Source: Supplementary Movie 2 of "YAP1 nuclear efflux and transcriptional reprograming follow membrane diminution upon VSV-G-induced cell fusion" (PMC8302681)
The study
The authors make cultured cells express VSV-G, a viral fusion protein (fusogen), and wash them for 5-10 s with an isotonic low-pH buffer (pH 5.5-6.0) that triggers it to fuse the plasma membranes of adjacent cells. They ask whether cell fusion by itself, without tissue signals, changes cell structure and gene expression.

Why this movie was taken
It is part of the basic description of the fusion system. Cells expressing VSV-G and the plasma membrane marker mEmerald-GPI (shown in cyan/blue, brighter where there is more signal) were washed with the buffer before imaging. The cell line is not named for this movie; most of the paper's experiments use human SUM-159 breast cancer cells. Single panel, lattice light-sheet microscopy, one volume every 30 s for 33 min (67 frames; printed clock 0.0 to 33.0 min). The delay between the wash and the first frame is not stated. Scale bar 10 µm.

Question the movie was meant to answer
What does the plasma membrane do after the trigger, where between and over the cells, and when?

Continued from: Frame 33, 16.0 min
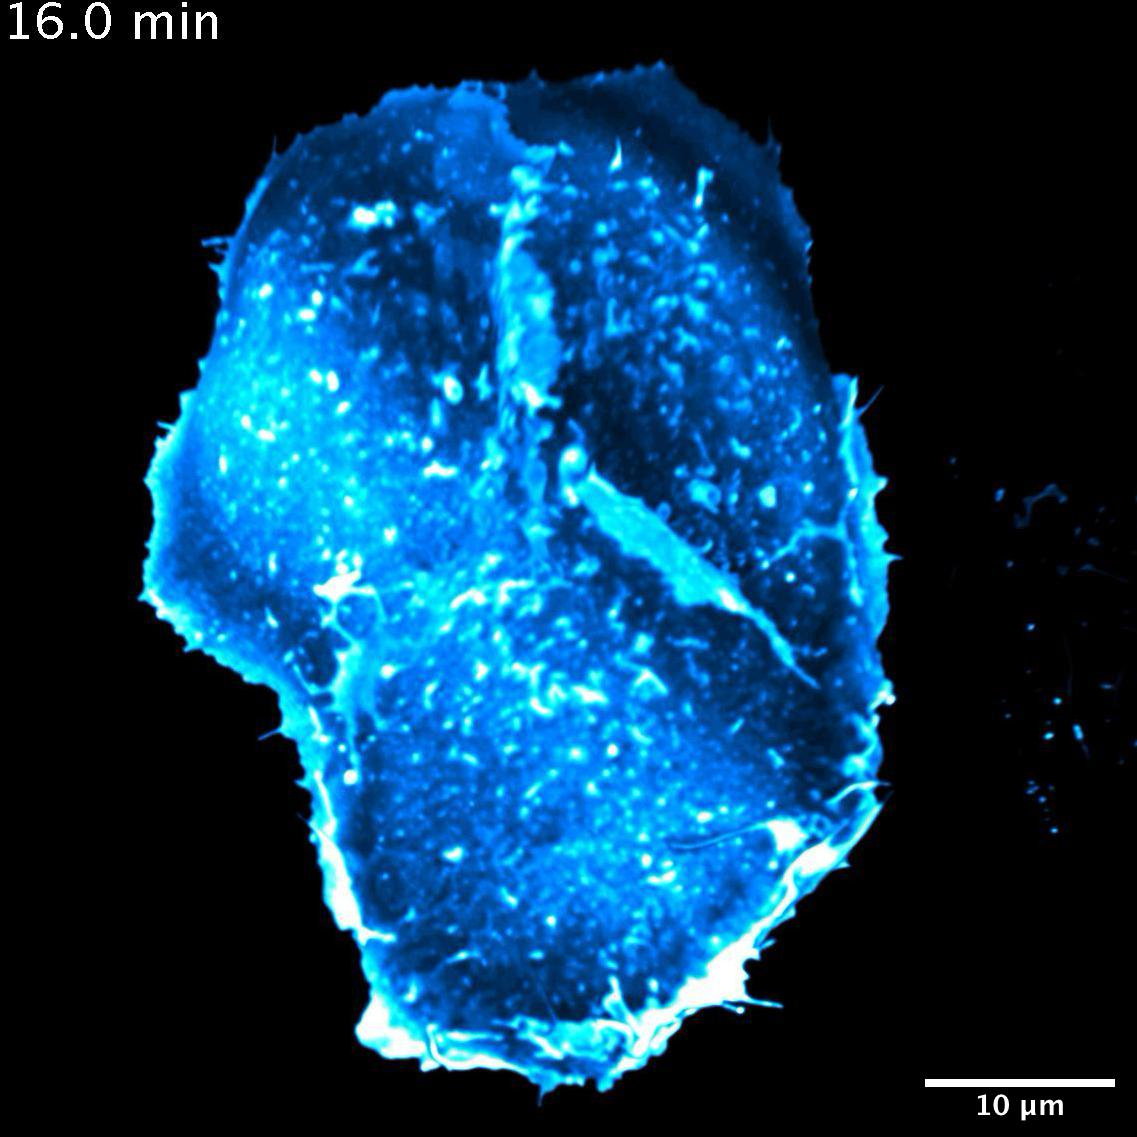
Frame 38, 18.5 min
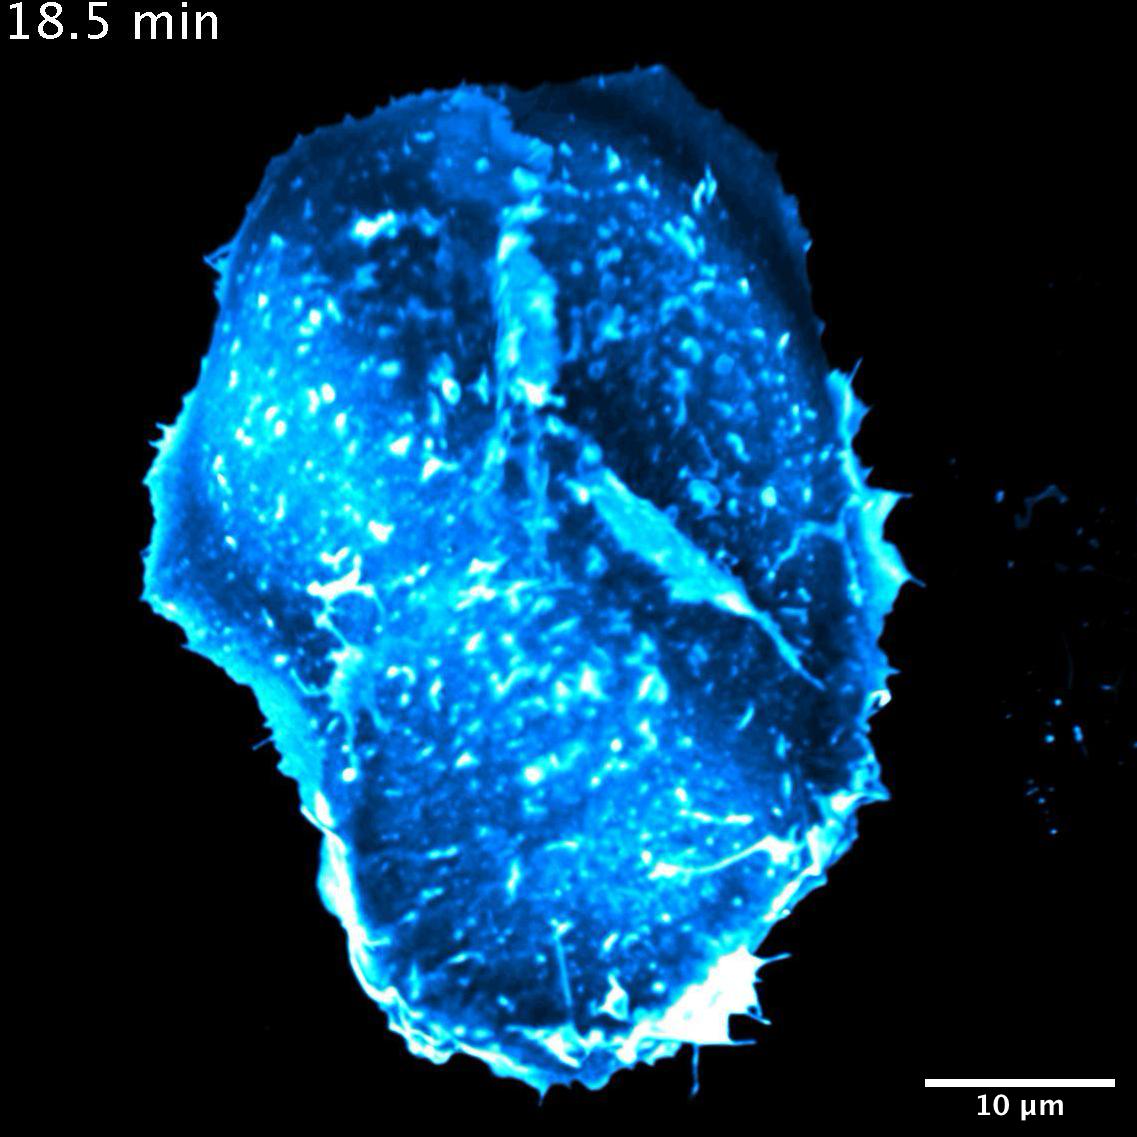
All three original cells now raise larger membrane folds on their upper surfaces, while the two main remnants change slowly. Puncta have become ridges around 1 µm long on the left, upper right and lower cells alike; on the lower cell they cover roughly twice the area they covered before 12 min. Such a shared change suggests a common cause, perhaps surplus membrane or lower tension after the septum was lost, but a direct effect of the wash or of light cannot be excluded.

The slack band barely changes, and its outer strand still stops short of the margin. The rounded knob at its inner tip disperses by about 17.5 min into small bodies and a faint strand reaching toward the upper seam, so it was a passing shape. The upper seam's inner end frays into fine strands, as leftover folds or tubules between openings would.

The lower cell's near corner draws in about 1-2 µm as the dense fold there thins, while membrane piles into a spiky patch at the far corner and a long thin process extends inward from the edge. Actin-driven protrusion probably pushes pointed lamellae 1-2 µm outward from the upper right cell's flank, and a broader sheet spreads beside the notch.

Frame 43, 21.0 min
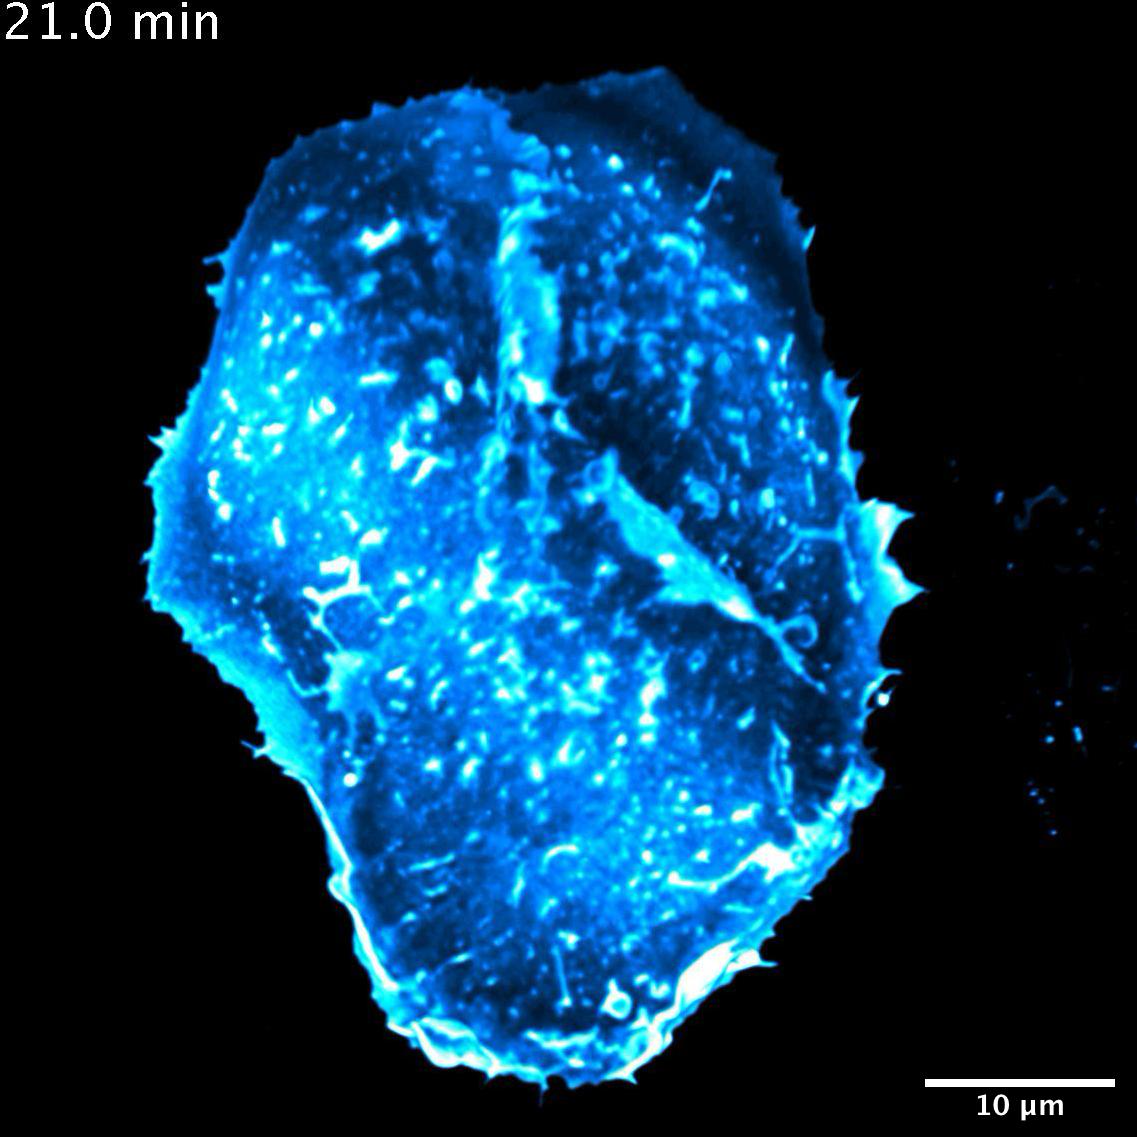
The cells keep their two main membrane remnants, but the connection between those remnants has weakened. The beads and faint strand that had reached from the slack band toward the upper seam are mostly gone, and the band now ends in a small hollow loop, visible from about 20.0 min. A hooked process on its outer strand curls almost into a loop between 19.5 and 20.5 min. Slack membrane curling into folds or tubules beside fusion openings would give such shapes. In the companion side view, the curtain assigned to the upper seam pulls up toward the roof until about half the height of the old wall is open. The remnants are thus removed by slow retreat of a free edge, while from above the bulk of the band and upper seam hardly changes.

The lower cell withdraws the spiky patch at its far corner by about 2 µm, mostly between 20.0 and 20.5 min, leaving a smooth, dense ridge. This abrupt collapse probably reflects loss of adhesion and myosin pulling, or a raised ruffle folding back. Meanwhile, the fold along its opposite flank thins, and a new fold rises near the broken seam's outer end.

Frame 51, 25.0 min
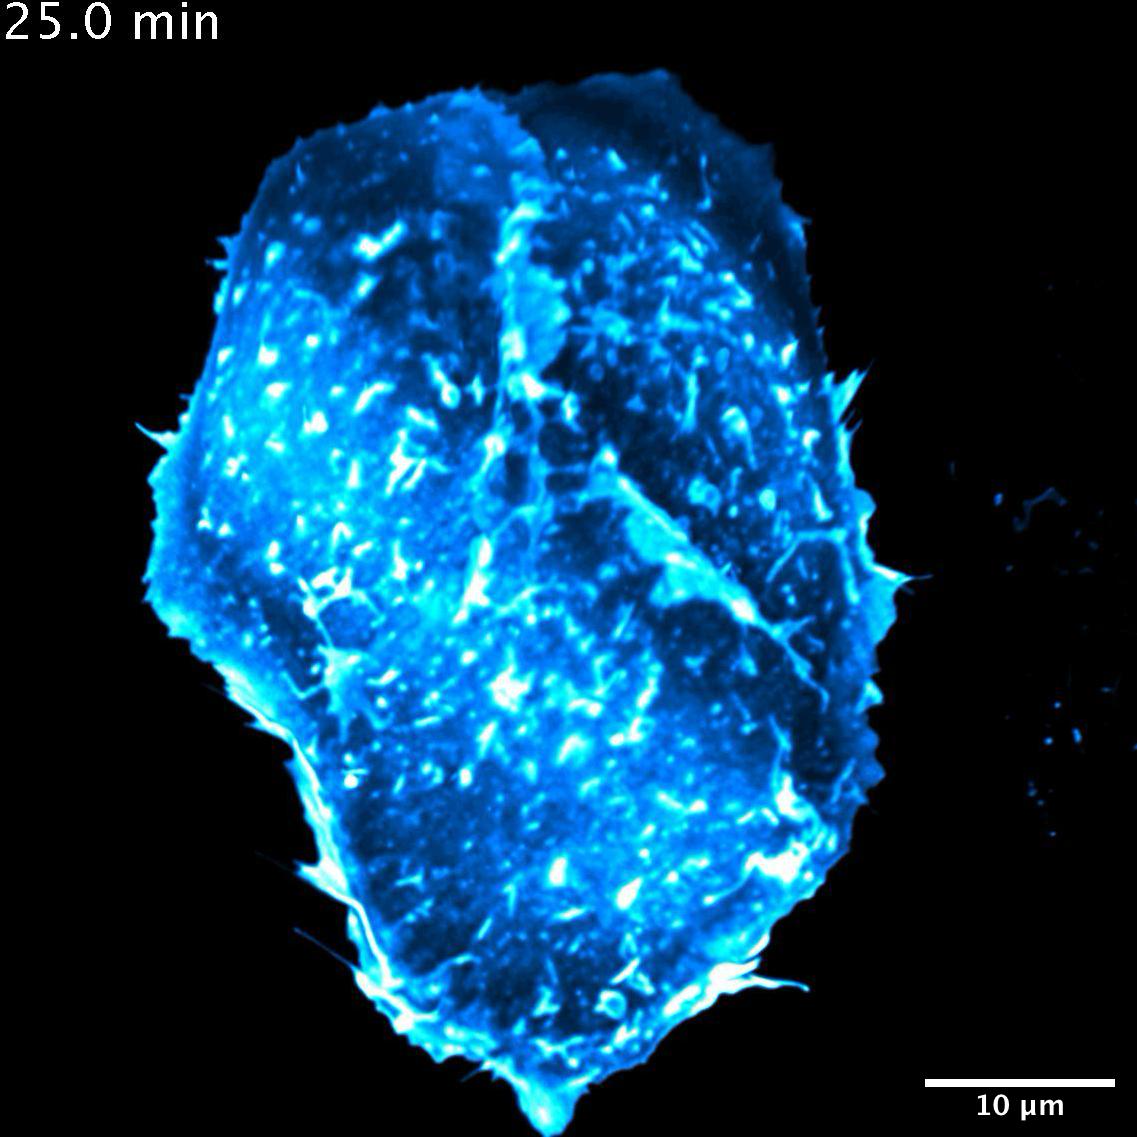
The cells keep both main membrane remnants, but a loose mesh of fine strands now spans the old three-way corner, linking the frayed upper seam to the slack band. The weakened connection noted at 21.0 min was therefore temporary, and this corner is not a steadily clearing gap. Residual folds or tubules between fusion openings could form such a mesh, but so could filopodia or overlapping edges. The band's hollow inner loop has become a compact tip, and the loop on its outer strand opens into a short fork by about 23.0 min, suggesting a flexible, still attached membrane process rather than a free vesicle. The outer strand still ends short of the margin.

The lower cell pulls in its far-corner ridge, leaving a thin process about 3 µm long by 23.0 min, probably a retraction fibre held by adhesion. Nearby, its tip pushes out a pointed lamella by at least 2 µm, mostly after 23.5 min, while the sheet beside the notch draws back into a fold: protrusion and retraction remain local.

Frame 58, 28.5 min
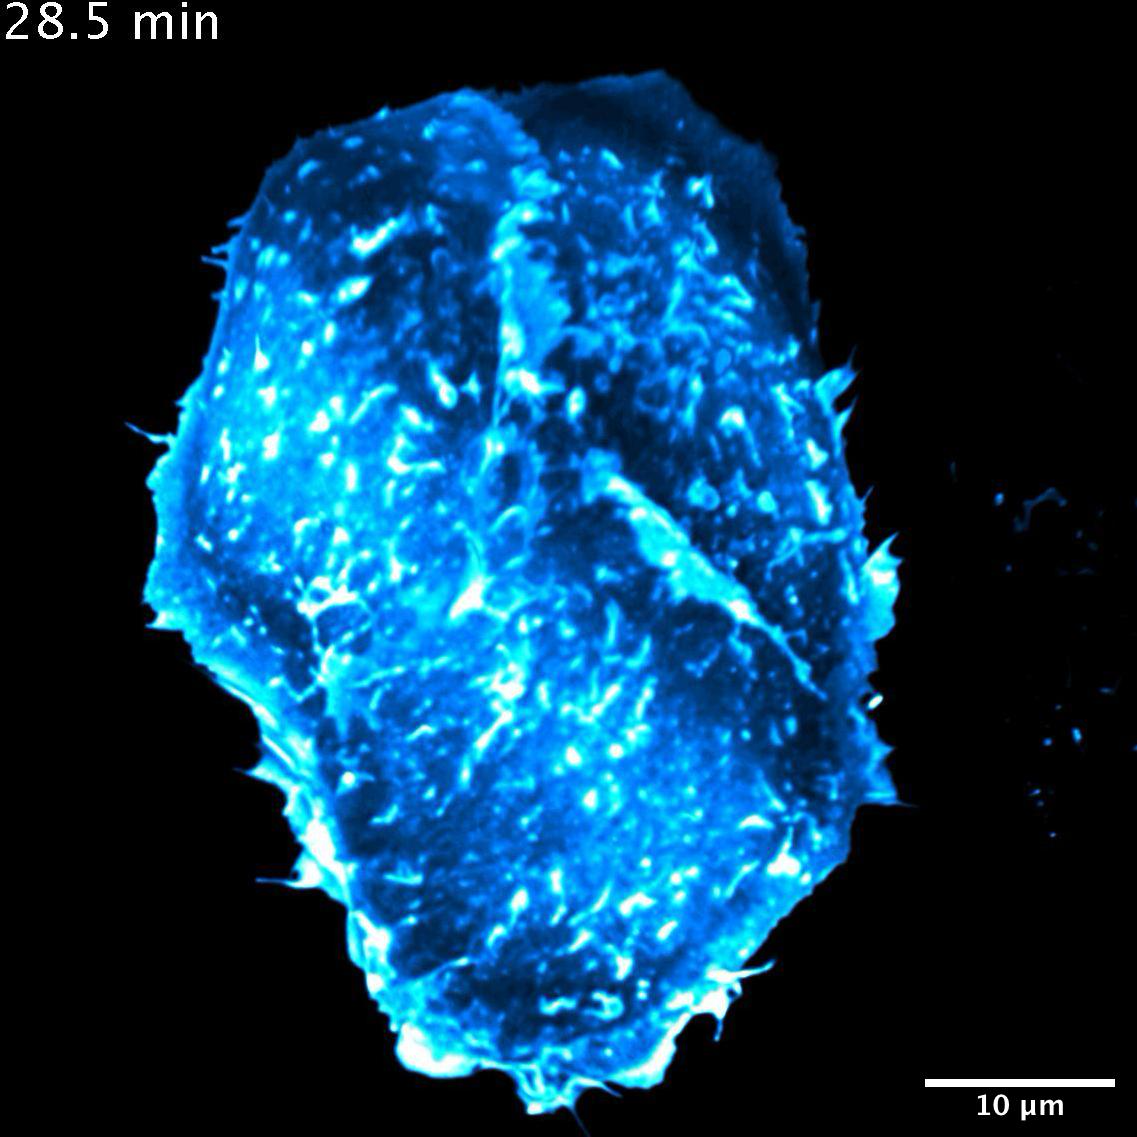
The cells still keep both main membrane remnants, but the loose link between them weakens again. The mesh at the old three-way corner loses its sharp strands, leaving a faint looped fold and a dim gap beside the slack band, so it was one more passing arrangement. The band narrows slightly, and the fork on its outer strand is gone, leaving a single process that still ends short of the margin. Membrane drawn back into neighbouring surface would explain this, as would a fold retracting; neither shows new fusion.

The lower cell reorganises its free edge. Its pointed tip pulls back about 1 µm and blunts by 27.0 min, then dense rounded folds build on both sides, while the flank below the notch spreads from a tight fold into a spiky lamella. Across its upper surface, short projections give way to longer, roughly aligned ridges by 27.0 min, while the dense far-corner ridge thins. Actin probably drives these changes, perhaps with excess membrane being redistributed.

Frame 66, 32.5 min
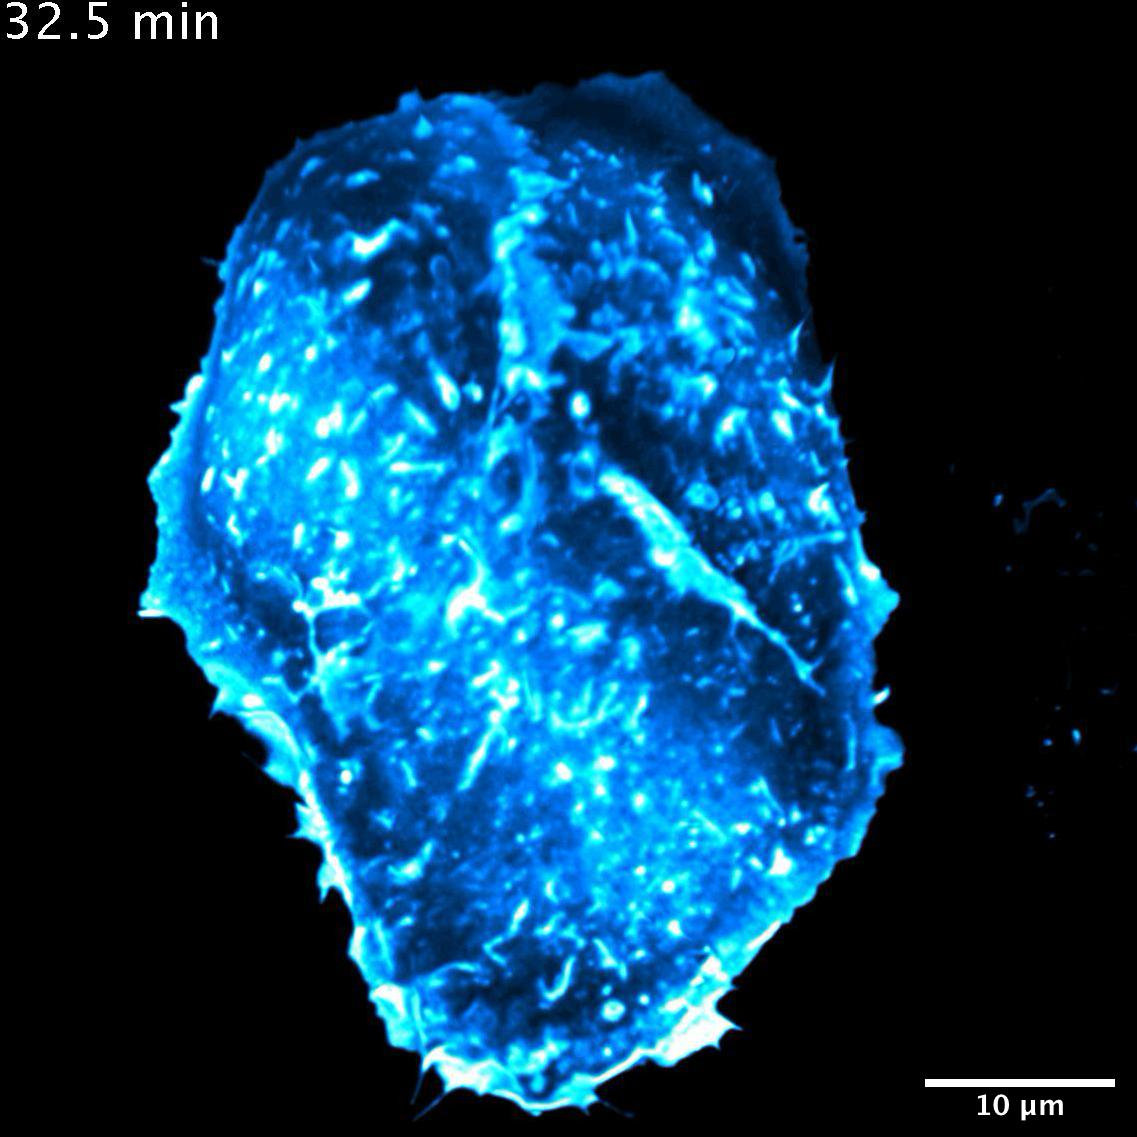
The original cells near the end of the recording joined beneath boundaries that are shortened but not erased. The slack band between the upper right and lower cells narrows from about 2.7 to 2.3 µm and its inner end tapers, leaving a small separate body beside it, while its outer strand still ends short of the margin. The wide upper seam and the looped fold at the old three-way corner persist. In the companion side view, the curtain assigned to that seam has shortened to a stump under the roof, with most of the height below it open. Fusion has therefore probably gone further than the bright lines seen from above suggest; the remaining double membrane is drawn in slowly, perhaps because cortex and adhesions hold it.

The lower cell remodels its edge faster. The rounded folds at its tip flatten into thin lamellae with pointed projections, and the flank below the notch loses its long process and thick folds before a new sheet spreads near the notch by 32.0 min. Curved ridges on its upper surface bend into hooks and a ring about 1 µm across, possibly actin-driven ruffles closing into macropinocytic cups, though uptake is not shown.

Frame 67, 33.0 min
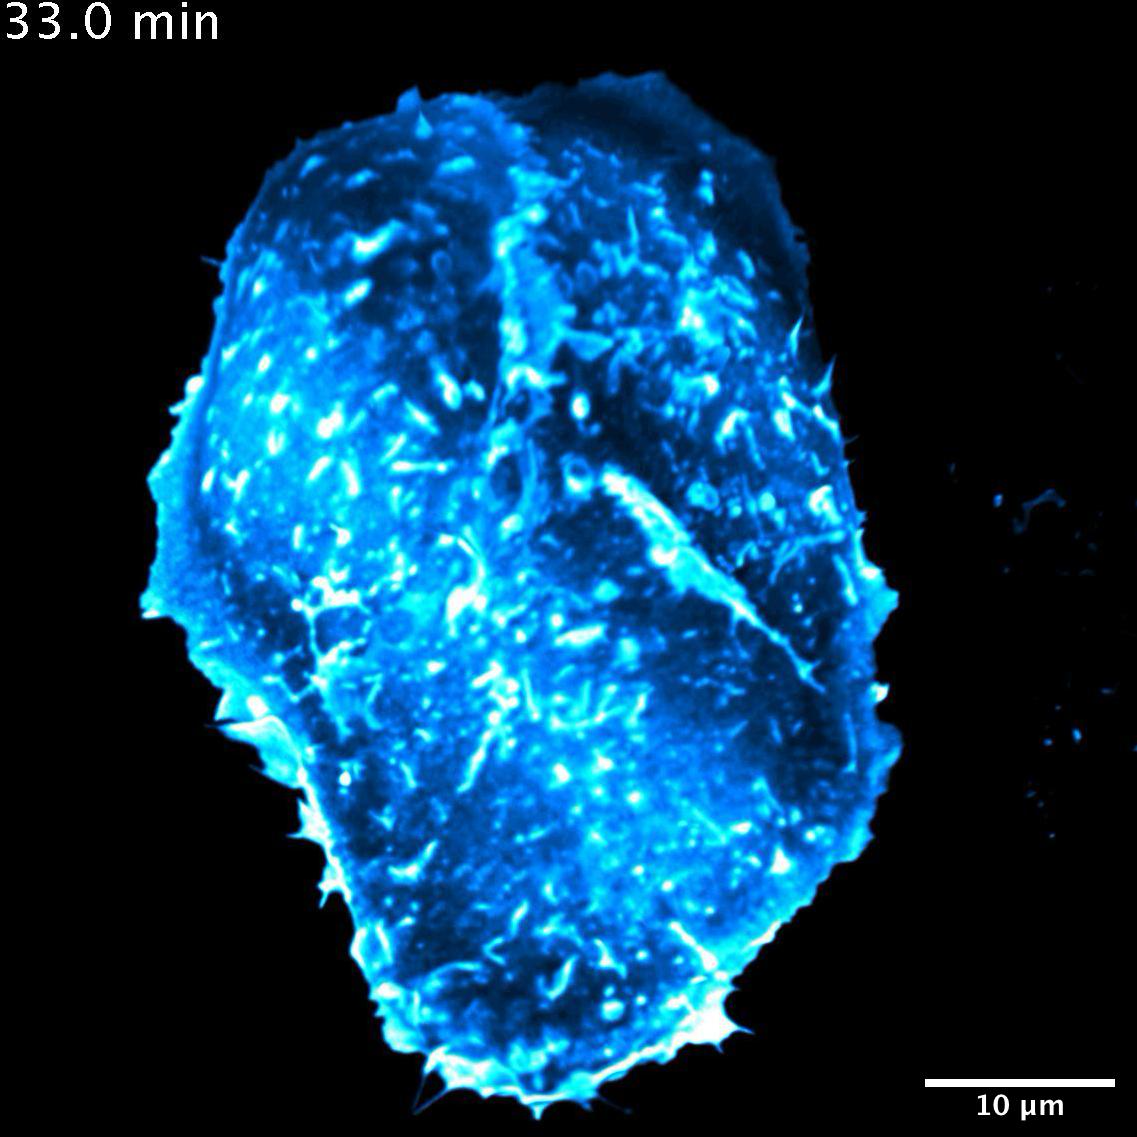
The cells finish the recording with both main membrane remnants in place. Neither the wide upper seam nor the slack band retreats in this last half minute, and the band's outer strand still stops short of the margin. The small body beside the band's inner end now appears as a hollow loop about 1 µm across, lying against the tip. It is probably a curled fold or vesicle, like the earlier loops there, and not a new opening. Over 33 min the three contacts took different courses: most of the left-lower boundary disappeared, while the other two lost their ends and, judging from the companion side view, probably much of their lower height, leaving membrane attached to the roof. A cytoplasmic marker would still be needed to show directly that contents mix.

The lower cell's edge remains active: below the notch its new sheet folds into a sharp-edged flap with pointed tips, and a straight ridge about 2-3 µm long rises inward from the far side of its tip. Actin probably drives both changes, largely independently of the contacts.

